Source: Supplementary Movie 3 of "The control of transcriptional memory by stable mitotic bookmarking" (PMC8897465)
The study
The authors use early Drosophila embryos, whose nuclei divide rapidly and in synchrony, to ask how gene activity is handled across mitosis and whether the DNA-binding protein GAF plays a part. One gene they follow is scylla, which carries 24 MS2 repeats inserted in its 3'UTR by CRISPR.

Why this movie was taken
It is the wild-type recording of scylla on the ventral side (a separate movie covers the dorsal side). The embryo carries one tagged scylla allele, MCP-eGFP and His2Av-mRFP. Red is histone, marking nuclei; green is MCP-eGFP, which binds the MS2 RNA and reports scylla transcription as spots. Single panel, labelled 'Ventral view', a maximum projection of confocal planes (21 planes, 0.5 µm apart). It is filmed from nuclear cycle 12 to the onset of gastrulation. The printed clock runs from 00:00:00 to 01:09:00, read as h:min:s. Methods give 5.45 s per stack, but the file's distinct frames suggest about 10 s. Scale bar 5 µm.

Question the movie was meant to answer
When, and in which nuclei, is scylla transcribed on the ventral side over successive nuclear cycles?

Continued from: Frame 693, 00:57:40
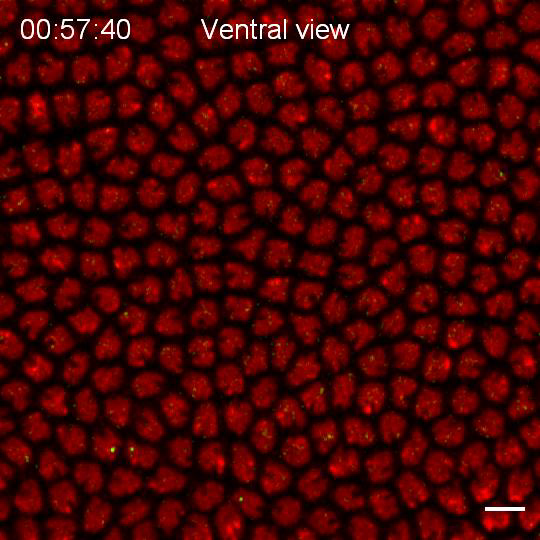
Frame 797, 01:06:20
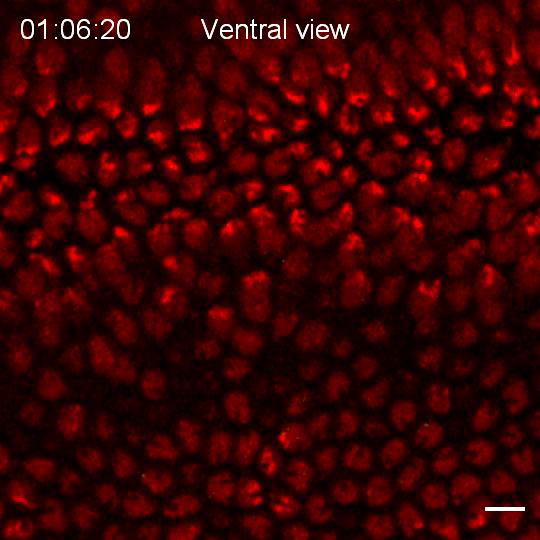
The ventral cells begin gastrulation, and their nuclei gather and tilt along a band across the upper third of the field, probably the ventral midline. Little moves until about 01:02:00; by 01:05:00 nuclei in the band are crowded and uneven. Now bright histone caps face it from both sides, on the lower ends of nuclei above and the upper ends of those below. Fly centromeric heterochromatin usually lies apically, so these caps suggest cell apices leaning inward, as expected when Fog signalling and apical myosin constrict mesoderm cells. Farther below, nuclei dim unevenly, probably displaced basally out of the stack. Caps weaken the 57:40 doubt that bright patches are heterochromatin, though tilt and depth affect their visibility.

Scylla shows at most an isolated focus or two, as at 01:03:00 and 01:05:00, all well below the band and none within it. MCP-eGFP background specks also fade, so silence is less certain. The region that fired first in cycles 13 and 14 surrounds this midline, while the last foci lie some 15–40 µm away. Transcription thus started near the midline and lingered farther from it, which makes dorsoventral input plausible.

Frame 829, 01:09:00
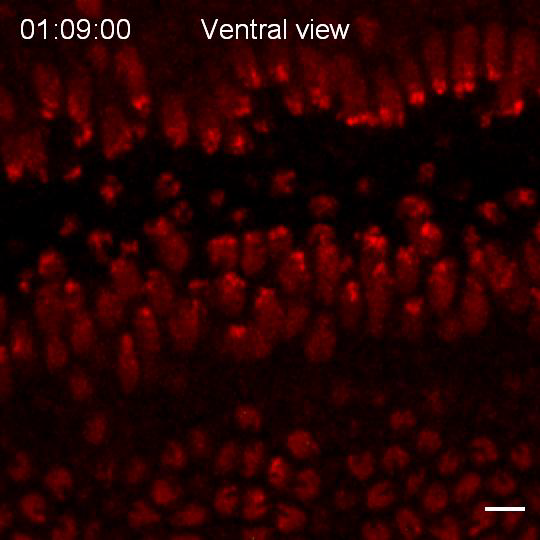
The mesoderm now folds inward, and the ventral furrow opens along the presumed midline. Nuclei in the band leave the imaged depth first near both ends of the field, by about 01:07:00–01:07:30, then through the right half and the centre, until a nearly continuous dark trough crosses the field by 01:08:40. Many shrink to small bright histone patches before vanishing. This fits cells sinking basally with their apical ends last in view, and so supports the patches as apical heterochromatin. In other fly embryos, pulsed apical myosin constriction followed by cell lengthening and shortening drives this descent; myosin is unlabelled here.

Flanking nuclei tip until seen nearly side-on, with caps facing the trough. Some are about 8–9 µm long, giving direct support for the columnar elongation inferred at 48:50. Farther below, nuclei stay round and nearly in place beyond a dim zone, where others probably lie too deep.

Scylla shows no convincing MCP-eGFP focus, although lost depth and faded MCP-eGFP could hide activity. Its main ventral activity was thus the brief early cycle 14 pulse.

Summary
The syncytial nuclei alternate rapid divisions with interphases, so scylla has only short windows for transcription until cycle 14 lengthens. In probable cycle 12 (00:00) no MCP-eGFP focus is convincing. After mitosis (anaphase by 04:20), foci appear in cycle 13 nuclei from about 12:30 and reach about one in four by 15:00; these vanish as chromosomes condense (16:00–17:20), probably because mitotic Cdk1 activity blocks initiation. Anaphase then sweeps inward at 18:00–18:50, and the daughters swell from about 2.4 to 3.3 µm as import and decondensation probably resume, while the nuclear layer stretches and recoils. Scylla restarts at 23:40, reaches slightly over a third of nuclei around 31:20–33:00, and remains common until 35:40, with individual nuclei switching on and off. It is sparse by 40:00, without mitosis. The nuclei become angular, slightly slimmer and then notched during the expected period of cellularization. From about 01:02 they gather along the presumed ventral midline, and by 01:08:40 the sinking mesoderm leaves a furrow, flanked by elongated, tilted nuclei.

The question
Ventral scylla is undetected in cycle 12, appears in a minority late in cycle 13, and is transcribed mainly in a pulse during early cycle 14. Foci start about 5.5 minutes after cycle 14 anaphase, versus over eight minutes in cycle 13. In both cycles they begin in the upper two-thirds of the field, around the line where the furrow later forms. In cycle 14, at the peak, about half the nuclei near this line are active at once and nearly all fire at some time; activity spreads downward several minutes later. The pulse then fades from the upper field first, leaving rare foci mostly in the lower field. Frames at 13:00–15:00, 23:40–25:40, 30:00–35:40 and 43:00 show this best. The movie answers the timing fairly clearly and the broad spatial order too, but counts depend on a detection threshold, MCP-eGFP background fades after about 40:40, and the furrow hides nuclei. Without traced lineages or GAF loss, it cannot establish memory or GAF's role: active mothers and early daughters share a region, so position alone could mimic memory.

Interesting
Scylla shuts down by 40:00 within interphase, roughly in the order it started. Dorsoventral activators followed by a repressor such as Snail could produce this, but scylla also declines within cycle 14 in the companion dorsal recording, so a general change in activators or repressors is as plausible. I am confident of the decline, but not of its cause. Quantifying foci by distance from the furrow, with depth and bleaching controls, in Dorsal and Snail mutants would test it.

After mitosis, the nuclear layer stretches along one axis while narrowing across it (19:50), then reverses (21:20) and comes to rest by about 22:30. This suggests that the cortex stores and releases strain. I am confident of the movement, but its actin basis is a guess; imaging actin and microtubules, with acute inhibition of each, would test it.

One small nucleus fails to condense with its neighbours and vanishes by 04:20. A gap on the same side persists, and nuclei beside it elongate and narrow it. Loss of one nucleus may therefore locally reshape the layer. I am moderately sure the two are linked; lineage tracking and laser ablation of a single nucleus could test this.

